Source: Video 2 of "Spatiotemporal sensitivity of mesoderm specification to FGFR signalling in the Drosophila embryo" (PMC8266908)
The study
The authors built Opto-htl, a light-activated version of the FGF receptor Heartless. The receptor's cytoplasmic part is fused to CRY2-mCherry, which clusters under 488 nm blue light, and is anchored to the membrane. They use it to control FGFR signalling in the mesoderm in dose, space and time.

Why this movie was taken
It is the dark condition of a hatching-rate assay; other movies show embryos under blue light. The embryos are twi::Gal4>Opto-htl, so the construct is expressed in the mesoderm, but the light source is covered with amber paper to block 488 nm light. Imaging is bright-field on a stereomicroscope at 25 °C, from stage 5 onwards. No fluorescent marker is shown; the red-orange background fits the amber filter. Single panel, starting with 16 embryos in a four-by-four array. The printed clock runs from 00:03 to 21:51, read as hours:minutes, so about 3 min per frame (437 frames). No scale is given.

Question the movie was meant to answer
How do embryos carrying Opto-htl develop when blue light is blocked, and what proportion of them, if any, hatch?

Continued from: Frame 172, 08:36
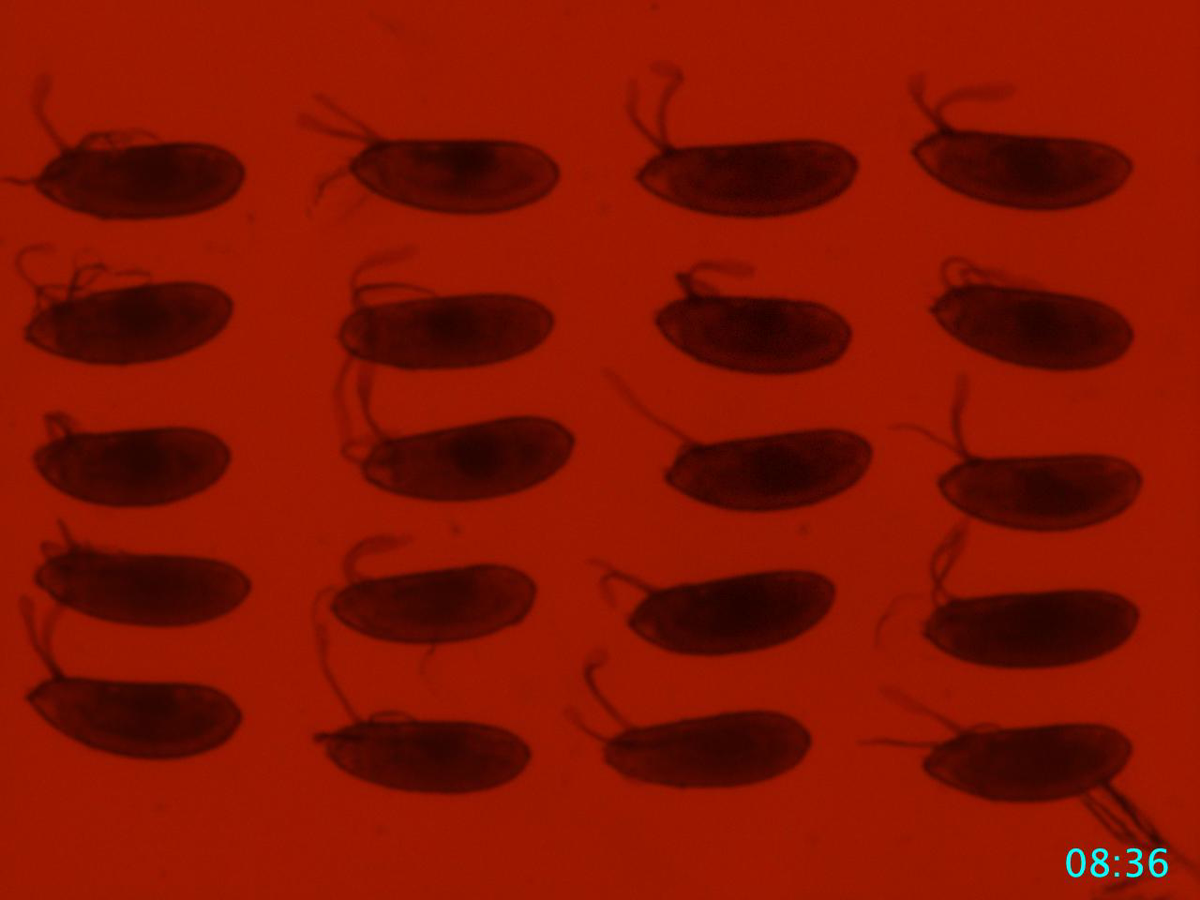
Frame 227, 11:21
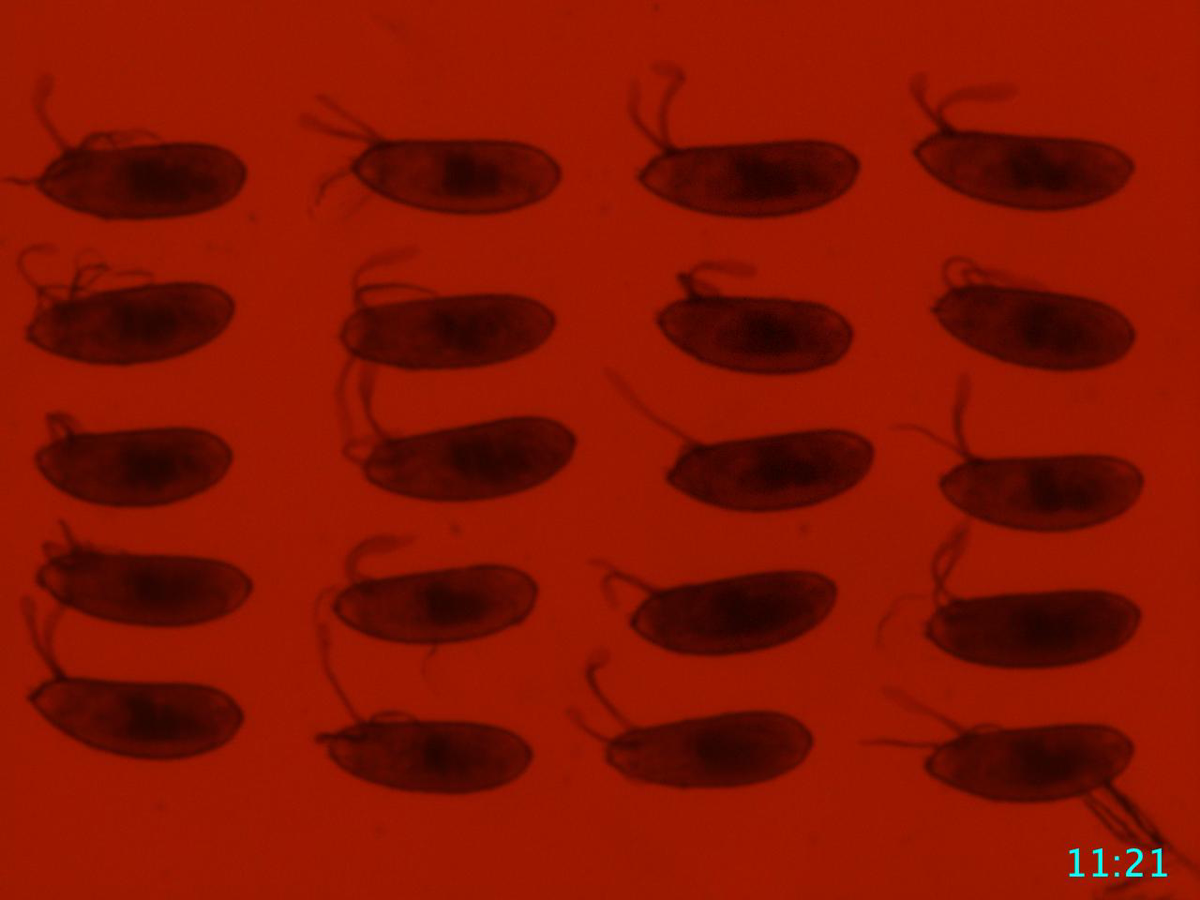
Several of the more advanced embryos are probably beginning to divide the midgut into chambers around the yolk. Their yolk first stays a single mid-body mass, then becomes lobed, with paler bands between dense patches. The last embryo of the third row shows this by about 10:27, the second of the second row by 10:54 and the last of the first row by 11:21. Many fourth- and fifth-row embryos are still only compacting, in keeping with their lag.

In wild type, this happens around stages 15 to 16, when visceral muscle constricts the midgut under Hox, Dpp and Wingless control. Orderly lobing would suggest that unlit Opto-htl leaves visceral mesoderm working, but somatic muscle and heart remain untested. No embryo has hatched.

The transparent second embryo of the first row also holds a central, lobed yolk mass, keeping pace with its neighbours.

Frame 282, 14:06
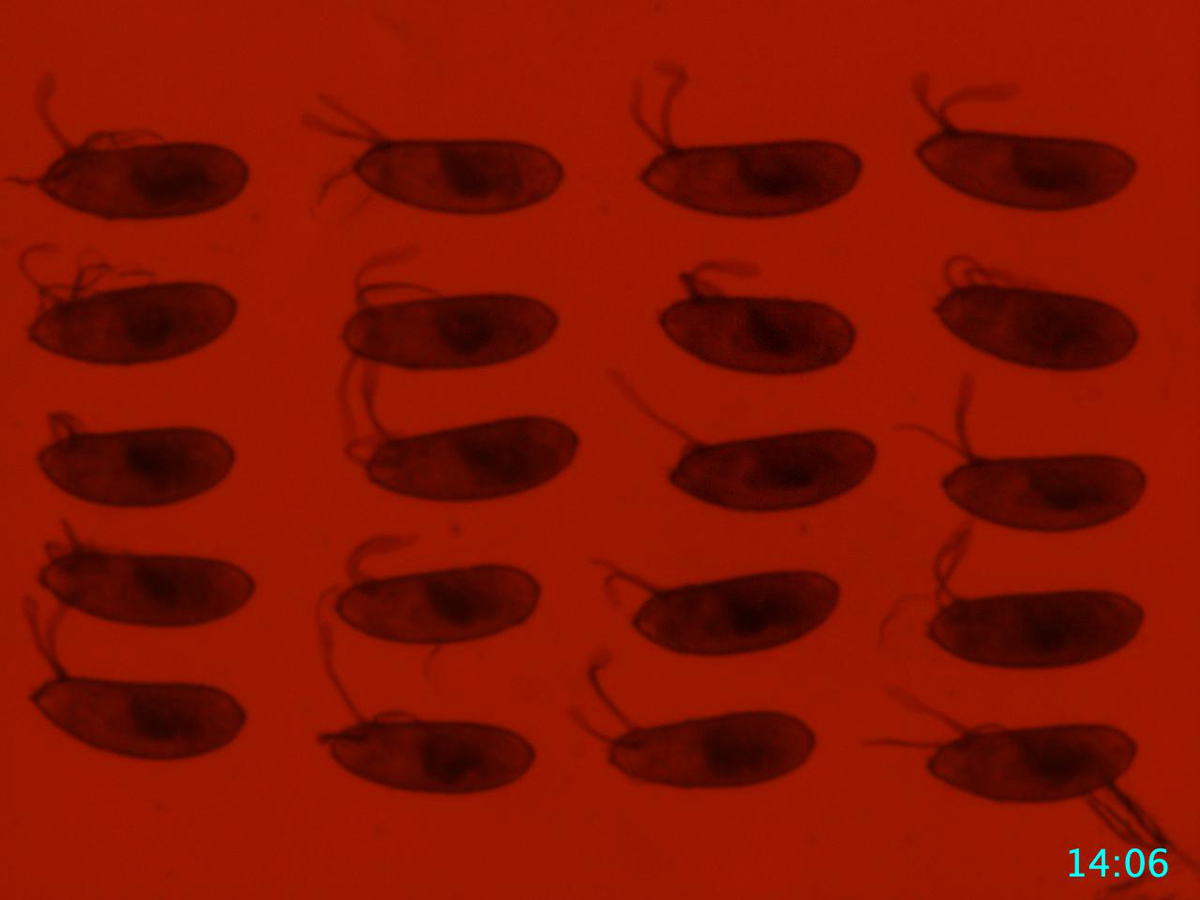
The fourth- and fifth-row embryos now reach the lobed-yolk stage, while most of the population appears to be moving from midgut chamber formation to gut looping. The second embryo of the fourth row splits its yolk into several transverse bands by about 12:15. By 12:45 these give way to a less regular, two-lobed mass, which ends as an oblique clump. Elsewhere, stacked bands similarly become bent, rounded or off-centre; the second embryo of the second row briefly shows a ring-like mass around 13:39.

In wild type, the chambers lengthen and coil once visceral muscle has constricted the midgut, around stages 16 to 17. Working gut muscle would fit this orderly sequence, strengthening the case that unlit Opto-htl leaves visceral mesoderm largely functional.

Movement inside the embryos also starts to rise. Change from one frame to the next is steady until about 11:30, then climbs in nearly all of them, first and most in the last embryo of the third row, which shows sharp bursts from about 13:36. Gut contractions and the first body-wall twitches could both contribute, and three-minute sampling cannot separate them. All twenty embryos remain in their shells.

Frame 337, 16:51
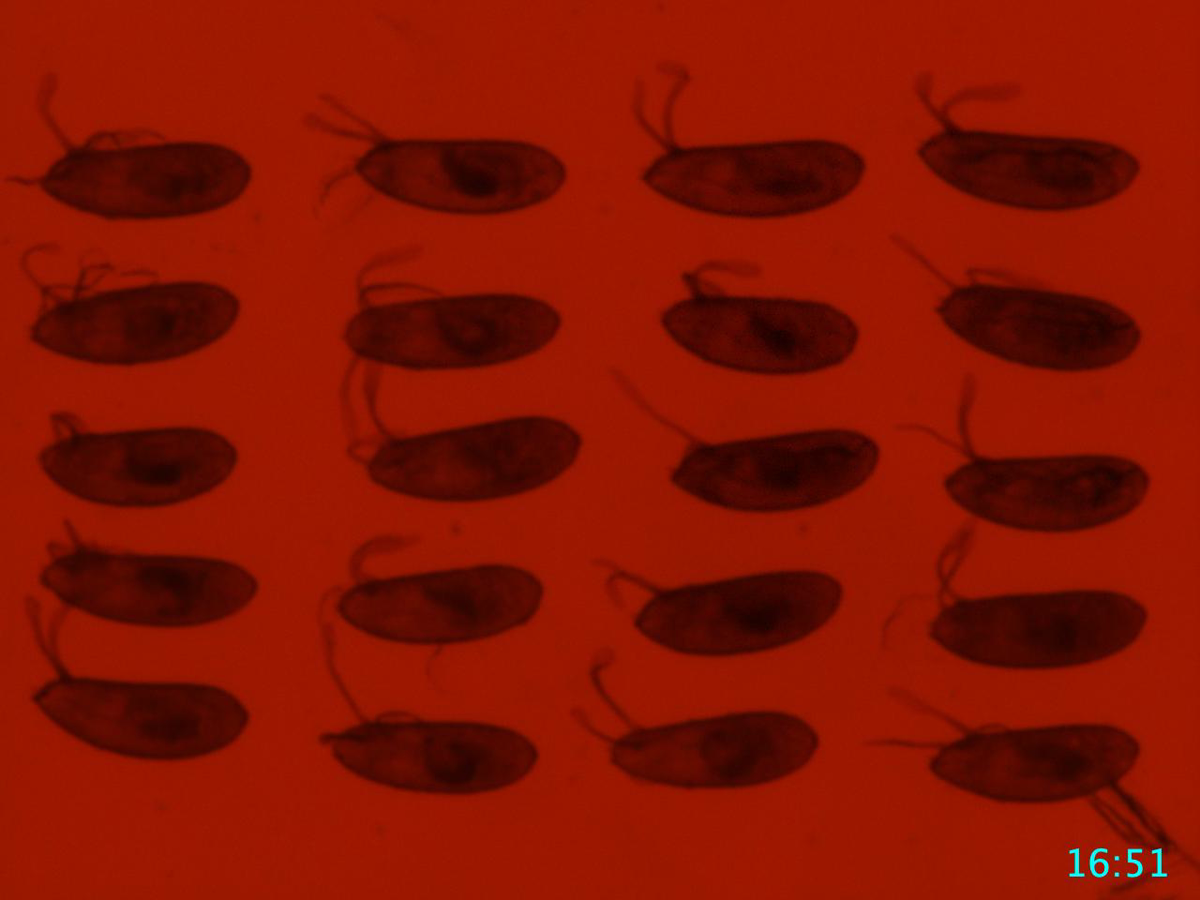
Body movement becomes vigorous in nineteen embryos, and the most advanced begin filling their tracheae with gas. Frame-to-frame change now comes in irregular bursts several times the earlier level, as expected when body-wall muscle starts contracting. In the last embryo of the third row, sharp dark lines appear lengthwise near the posterior end at about 15:42 and extend along the body by 15:54. Similar lines appear in its third-row neighbour and the last embryo of the second row at about 16:33, then in the last of the first row. Gas replacing liquid scatters light, so a tube already present becomes visible abruptly.

Tracheal branching uses another FGF receptor, Breathless, but gas filling also needs differentiated somatic muscle: embryos with severe muscle-formation defects fail to fill, while visceral and heart muscle are dispensable (PMC4736026). Filling is thus indirect evidence that somatic muscle formed without blue light. Meanwhile the yolk curls into rings, as in the second embryos of the second and fifth rows, supporting continued gut looping.

The second embryo of the first row departs from the rest. Its internal movement had risen with its neighbours' but falls back to baseline at about 15:45 and stays there, with its yolk loop frozen and no tracheal trunk visible. It has probably arrested. All twenty remain in their shells.

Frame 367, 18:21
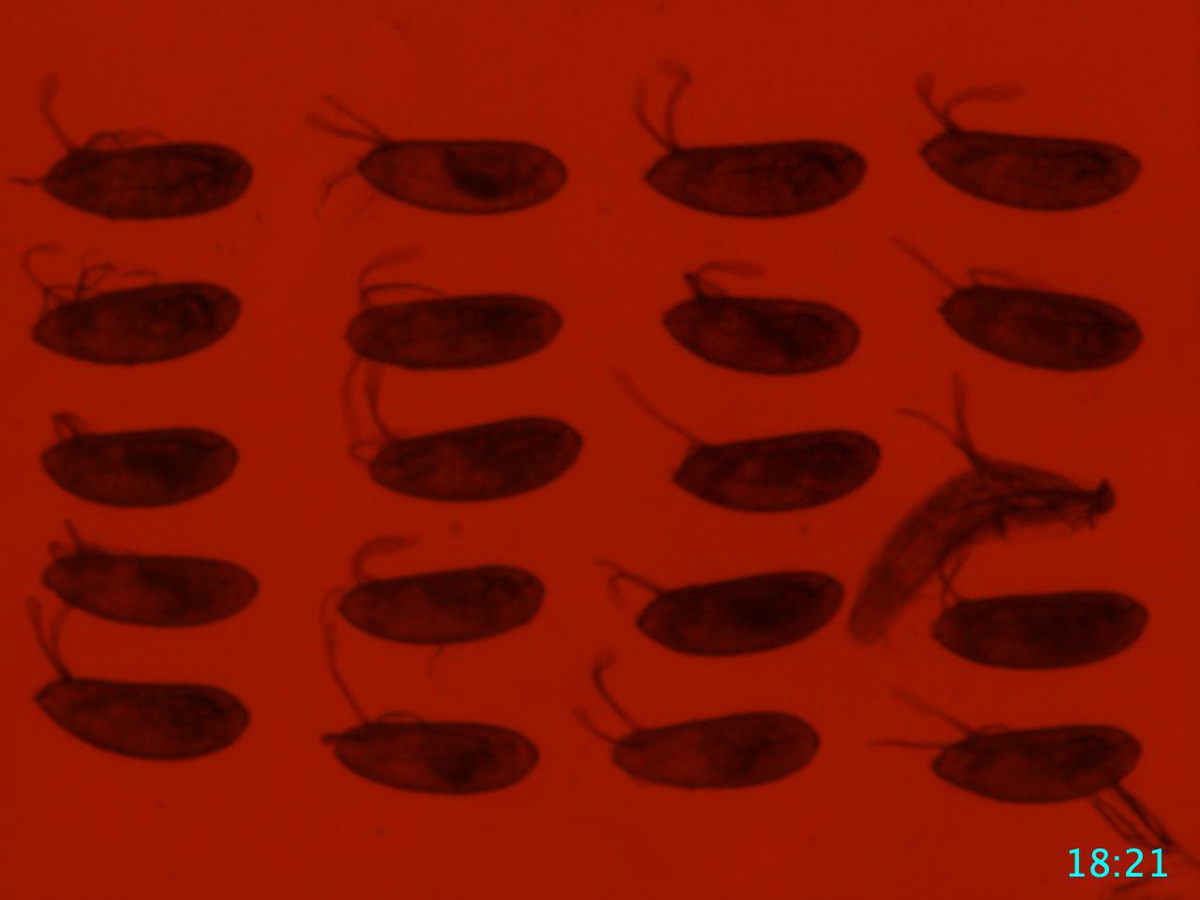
The most advanced embryo, the last of the third row, hatches: it is sealed at 18:12, its front end pushes out at 18:15, and by 18:18 to 18:21 a long larva extends past the anterior end. The posterior part of its body probably still lies in or over the collapsed shell. In wild type, the larva tears the shell with its mouth hooks and pushes out with peristaltic waves, so working body-wall muscle and motor circuits are likely here. Unlit Opto-htl is therefore compatible with functional somatic muscle in at least this animal. The heart remains untested, since hatching does not require it.

This embryo was also the first to show gas-filled tracheae, about two and a half hours earlier, as expected for one of the oldest. Similar lines have now spread to most of the others, including the first embryos of the first two rows by about 17:15 and several fourth- and fifth-row embryos by 18:00. In many, the compact yolk breaks up as they move, abruptly by about 17:36 in the second embryo of the second row. The second first-row embryo keeps a dense clump, no tracheal trunk and no detectable movement, which points to arrest more than to lag. One of twenty has begun leaving its shell.

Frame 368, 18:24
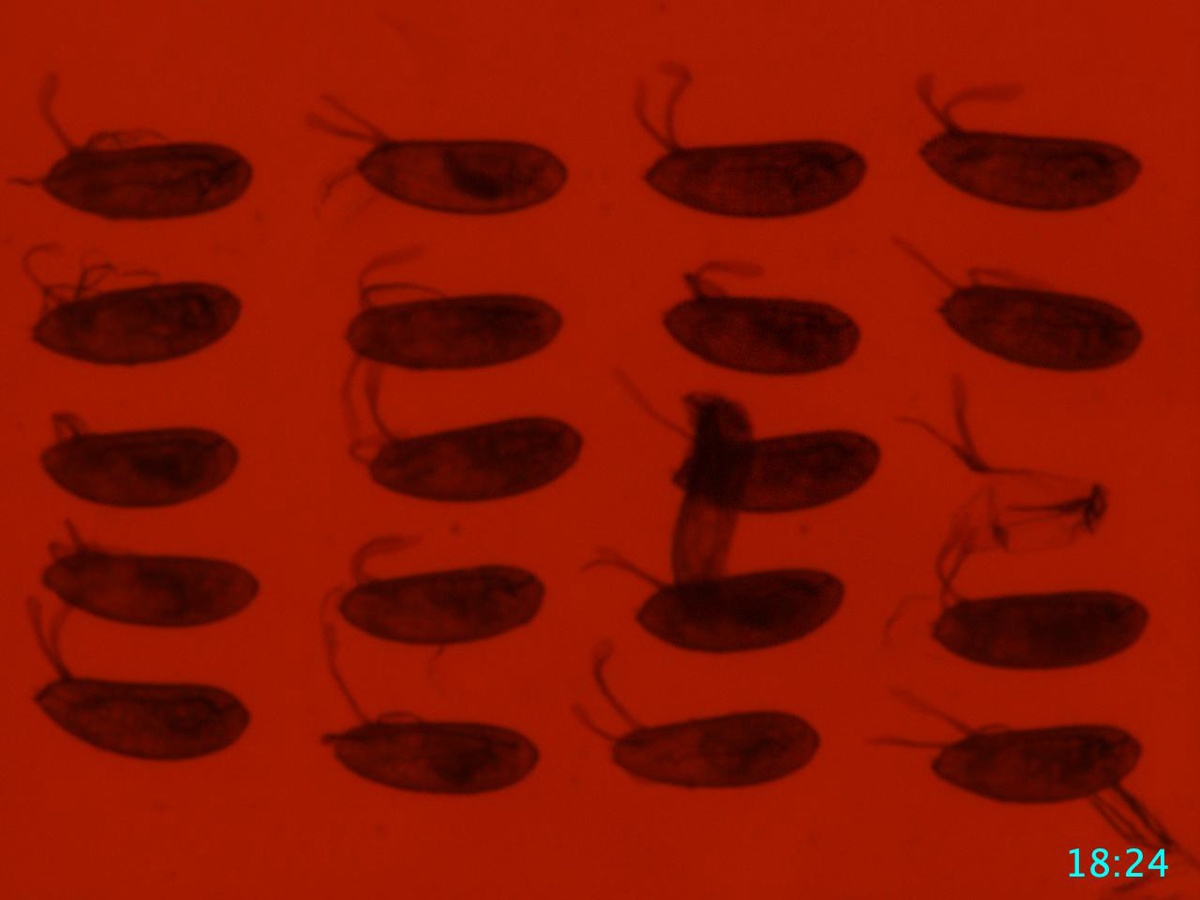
The first larva has now hatched completely. Three minutes ago its posterior still lay over the shell. That shell is now a collapsed, transparent envelope, and the larva lies about an egg length away, draped across the third embryos of the third and fourth rows. Both neighbours keep their outlines beneath it, so this is the same animal rather than a second hatching.

A larva crawls by waves of body-wall muscle contraction passing from segment to segment, driven by motor circuits in the nerve cord. Travelling this far so soon after emergence makes working somatic muscle more likely in this animal. Frames three minutes apart do not resolve the waves themselves, and passive drift could have added to the displacement. Muscle that works well enough for hatching argues against severe mesoderm damage from unlit Opto-htl, but would not exclude subtle muscle or heart defects.

One of twenty has hatched; the other nineteen remain in their shells, with no clear developmental change over this short interval.

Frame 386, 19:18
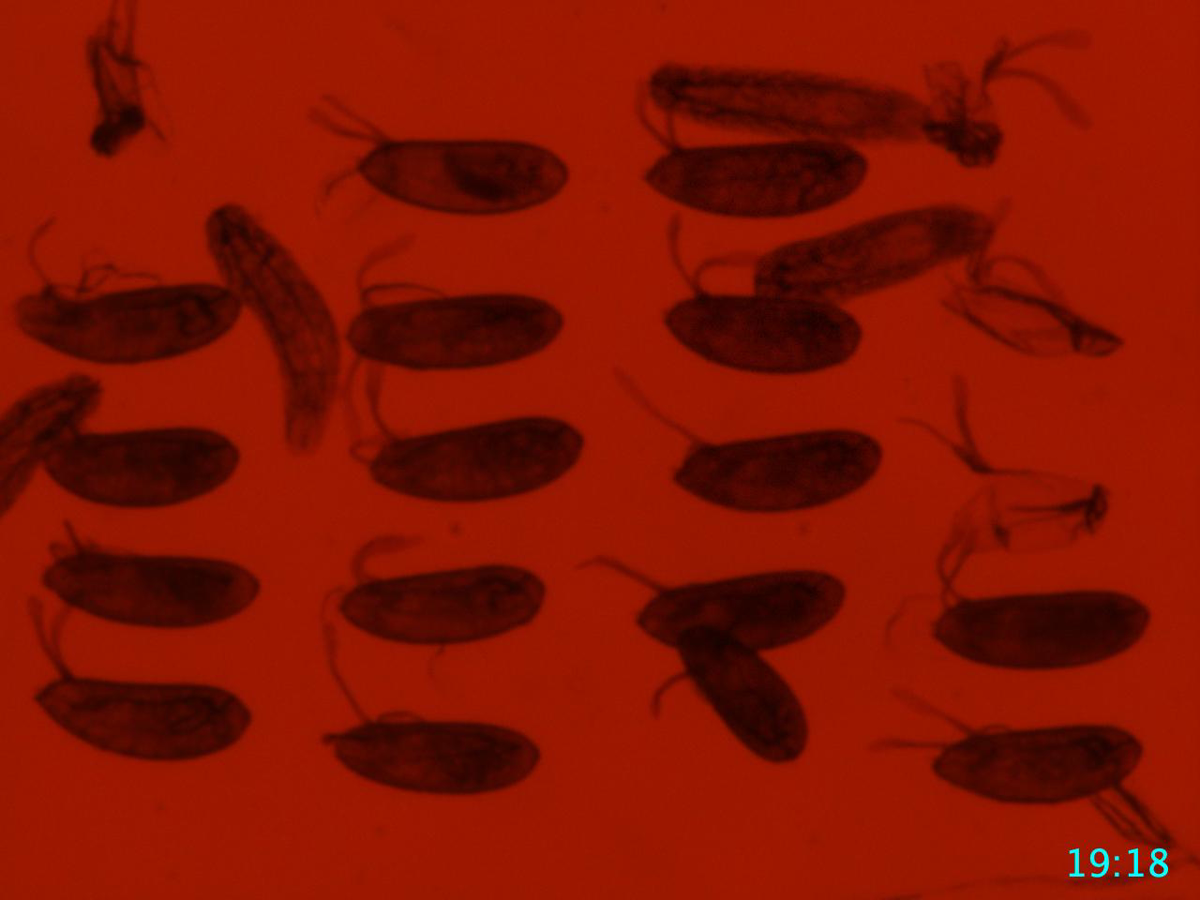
Hatching now spreads through the older embryos. The last first-row embryo starts pushing out at its anterior end at 18:42 and has already left its shell by 18:45. The last of the second row pushes out at 18:57, is half out at 19:00 and gone by 19:03. The first embryo of the first row leaves between 19:09 and 19:15. Four of twenty have hatched, matching four larvae and four empty shells, and the first embryo of the second row bulges past its anterior end from 19:15.

All five showed tracheal gas beforehand, about two hours or more earlier. The third embryo of the third row also did but remains enclosed, so filling does not fix the hatching time. The exits themselves take only about three to six minutes in the last-column animals.

Larvae bend, crawl across the array and leave view, strengthening the case for working body-wall muscle without blue light. One probably pushed the third fifth-row embryo out of place, still in its shell. The second first-row embryo keeps its dense yolk and shows none of its neighbours' movement, so it still appears arrested.

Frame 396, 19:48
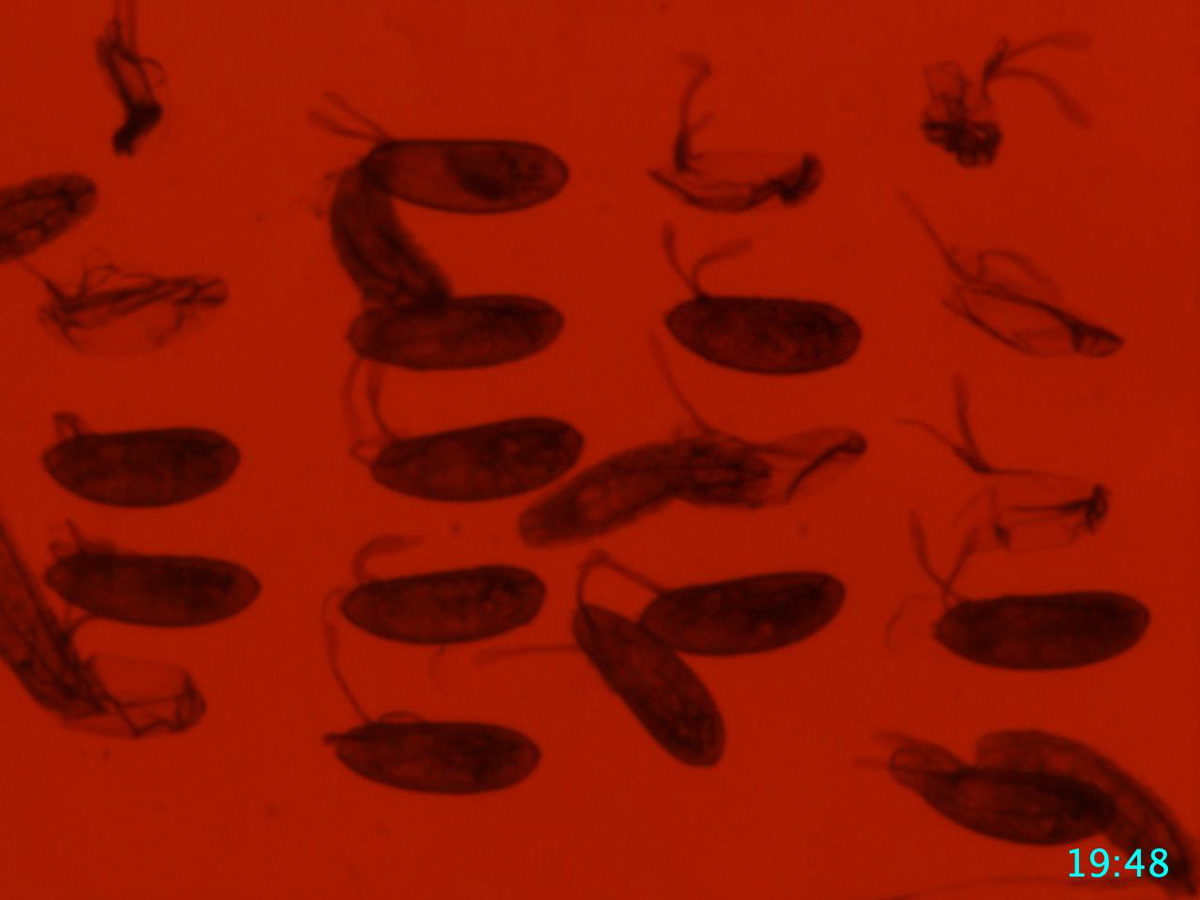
Hatching has now reached eight of the twenty embryos. The bulging first embryo of the second row has left its shell by 19:21. The third of the first row bulges past its anterior end at 19:24 and has gone by 19:30, making six complete exits. The third of the third row protrudes from 19:30 and the first of the fifth from 19:33, and by 19:48 both are mostly out, their posteriors still at the collapsing shells. The last fifth-row embryo is starting too: it is sealed at 19:45, but by 19:48 a pale front end projects past its anterior pole, distinct from the larva lying along its back.

Emergence is quick in some animals, within about six minutes, and drawn out in others, with a quarter of an hour between first bulge and near exit, probably because repeated peristaltic pushes are needed to free the trunk. Third-row tracheal gas appeared nearly three hours before emergence began, and a later-developing fifth-row embryo has overtaken older ones, so hatching order is not a simple readout of age.

More animals thus show effective body-wall muscle without blue light. The second first-row embryo keeps its compact yolk and remains the one animal without signs of activity.

